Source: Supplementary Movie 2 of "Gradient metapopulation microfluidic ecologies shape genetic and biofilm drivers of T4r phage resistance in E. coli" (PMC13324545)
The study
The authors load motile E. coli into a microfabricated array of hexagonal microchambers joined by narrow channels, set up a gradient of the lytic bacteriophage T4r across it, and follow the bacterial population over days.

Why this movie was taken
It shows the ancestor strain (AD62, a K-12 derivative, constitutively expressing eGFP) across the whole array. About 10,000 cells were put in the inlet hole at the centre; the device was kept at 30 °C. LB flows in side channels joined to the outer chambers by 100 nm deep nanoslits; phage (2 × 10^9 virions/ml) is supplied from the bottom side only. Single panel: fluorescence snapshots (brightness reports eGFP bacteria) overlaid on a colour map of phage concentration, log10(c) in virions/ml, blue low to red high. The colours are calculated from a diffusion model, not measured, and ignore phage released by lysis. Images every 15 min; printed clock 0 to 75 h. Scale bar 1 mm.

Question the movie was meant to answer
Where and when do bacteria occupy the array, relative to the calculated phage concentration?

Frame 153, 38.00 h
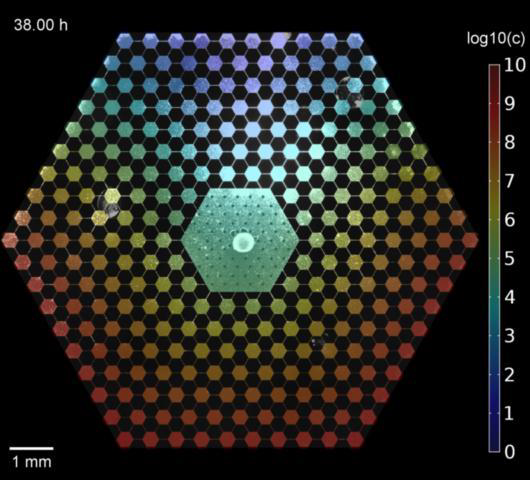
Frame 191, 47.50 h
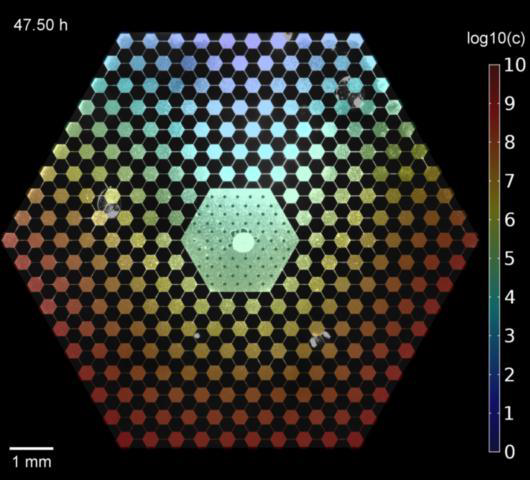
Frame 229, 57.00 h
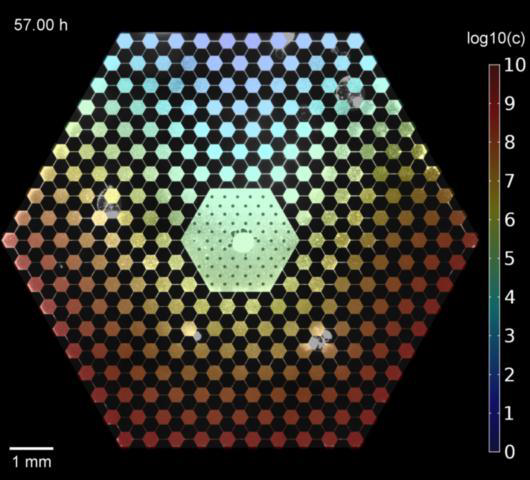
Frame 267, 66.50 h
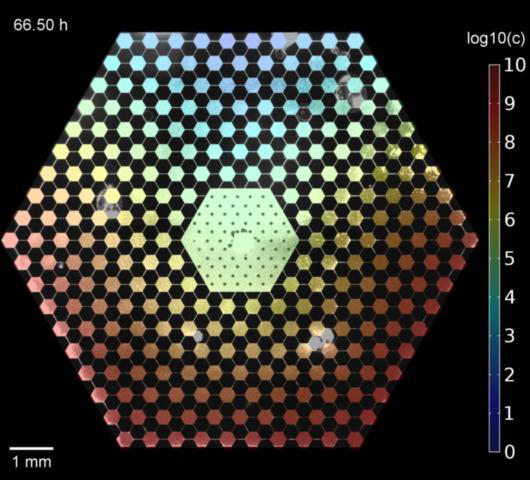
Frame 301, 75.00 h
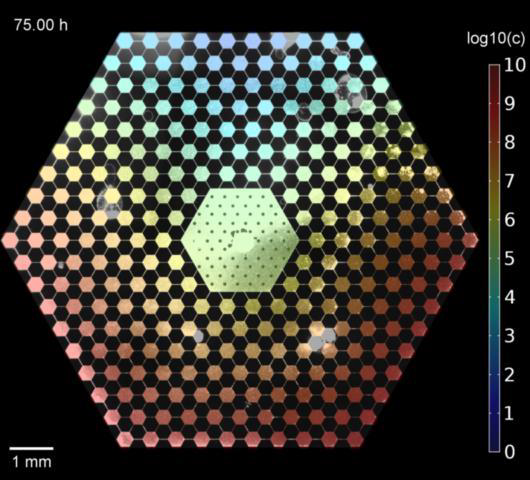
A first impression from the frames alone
One side is recolonised at the highest modelled phage while its mirror image mostly is not. Seen: the lower-left wall is occupied from about 29 h and loses its specks by about 44 h. It brightens again from about 52 h and fills inward and along the bottom edge by 75 h. The lower-right wall, lit about 22-31 h, never regains comparable signal. Established: T4-resistant E. coli with altered LPS or OmpC arise readily. Inference: a chance-founded, motile resistant lineage swept the left side. This would make lasting occupation depend on where a rare mutant arises rather than on mean phage dose. Uneven LB or phage supply, or real phage drawn down by dense cells, could also break the symmetry.

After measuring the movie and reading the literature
Bacteria refill one side of a phage gradient
In one device, bacteria reached the right-hand walls of a symmetrically modelled phage gradient first, but the right then dimmed while the mirror-image left filled densely; why is untested.

What this cannot settle comes first. This is one event in one device. No movie repeats it, no phage was measured by side, and no isolate has a position. The cause is untested, and one available test went against the simplest account.

The calculated phage gradient is the same on the left and right. If that dose alone decided where bacteria live, mirror-image chambers should fill alike. They do not. In the uncoloured recording of the same run, both lower walls start near 25.5 grey levels. The right leads at 29 h (62 against 37), then sinks to about 45 while the left holds at 70-76 and climbs to 236 by 75 h, against 79 on the right. The left ends brighter in 51 of 54 lower pairs. The main movie and Fig. 3a agree.

The reversal belongs to the perimeter: 19 of 19 pairs favour the right early and 19 of 19 the left late. Away from the walls only 44 of 104 pairs do both. Signal loss is strongly one-sided: 58 of 123 right chambers fell by more than a quarter at some time, against 2 of 123 on the left, although saturation could hide some late loss on the left. On the left wall, brightening moves from chamber to chamber in order at 0.25-0.31 mm/h. The first report needs one correction: the right wall did regain its own early mean level, with less texture.

The likeliest cause, by inference, is local lysis of sensitive cells on the right while insensitive cells filled the left. The authors ascribe dark areas to lysis, and their three isolates grow at a phage excess that suppresses the ancestor. But if early occupation had fed the phage that cleared the right, early-lit chambers should end darker. In the lower right they do not (rho -0.12), and 17 of the 18 chambers still dimmed at 75 h were interior. Emigration, starvation or a later supply fault on the right remain open. Supply weak from the start is unlikely, since the right lit first. A single resistant founder on the left is possible but not visible.

Asymmetric lysis zones in motile bacteria are known, as are T4-exposed fronts re-formed by less susceptible cells. What is left as new is a measured perimeter reversal in one run. Late maps of the other two runs, phage titres by side, and genotypes by position would decide it.

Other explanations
1. One chance-founded resistant lineage on the left (first reader; about 20% as main cause).
For: ordered delayed front down the left wall into modelled 10^8-10^9 virions/ml (8 of 8 steps). Against: the left interior was also filling from the centre and top from about 36 h, so no separate founder is visible; does not explain dimming on the right. Needs genotypes by position.

2. Uneven medium supply, flow or phage supply (about 27%).
For: Fig. 1a draws inlets on one side and outlets on the other; all 19 perimeter pairs agree late, as a device-wide bias would give; interior dimming unlinked to early occupation fits starvation or emigration as well as lysis. Against: the right walls lit first here, and the right led early in the mutant device, so supply was not weak from the start. A later fault on the right is open. Image orientation relative to Fig. 1a is not stated.

3. Phage drawn down by dense left-side cells (about 8%).
For: high density on the left. Against: supply is continuous and receptor mutants adsorb little. Untested.

4. Display or imaging artefact (about 3%).
Against: matched baselines, background subtraction keeps it, the right falls while the left rises, no repeated frames, and Fig. 3a shows it.

The remainder (about 2%) is unlisted.

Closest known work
Nearest: PMC13324545 itself (opened). It shows the final asymmetry in Fig. 3a and attributes dark areas to lysis. Left as new: the mirror-pair measurement, the perimeter reversal and the wall front, in one run.

Nearest outside it: PMC7108739 (opened by keyword). Motile bacteria and lytic phage in swim plates give a persistent, asymmetric, sector-shaped lysis zone. Differs: phage is spotted on one side, so asymmetry is imposed; no chambers, no reversal.

- PMC13685945 (opened by keyword): phage carried with migrating bacteria in lysis zones; notes that resistant mutants can heterogeneously colonise lysed areas. Differs: agar.
- PMC13674483 (opened by keyword): E. coli fronts cross T4-laden hydrogel with most cells still susceptible; at high phage the front is re-formed by a less susceptible subpopulation. Occupation therefore does not prove resistance. Differs: no imposed gradient or mirror comparison in the passages read.
- PMC9797572 (opened by keyword): E. coli and T7 coevolving on swimming plates. Differs: phage and format.
- PMC11142369 (preprint of the source, opened by keyword): same wording ('black areas').
- PMC8981919 (abstract only): resistance in on-chip antibiotic gradients.

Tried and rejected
- Early occupation predicts a dark end state: not supported in lower-right chambers (rho -0.12); over all right chambers early-lit ones end brighter (+0.70), confounded by dose.
- Larger early right lead, larger late deficit: signed correlation +0.79 over 19 perimeter pairs, 0.20 in the lower 10.
- Reversal as a whole-array rule: rejected, 44 of 104 interior pairs.
- Steady advance of the dark front: chamber counts barely changed after 44 h.
- Overlay artefact, neighbour glow, repeated frames: rejected.
- Mutant movie as replicate: too short, artefact on its left.
- Bottom-edge wall strip: misplaced, discarded.
- Front speed from levels 60-80: some chambers were already above these, so only 100-180 are used, and the corner chamber is left out of the fit.

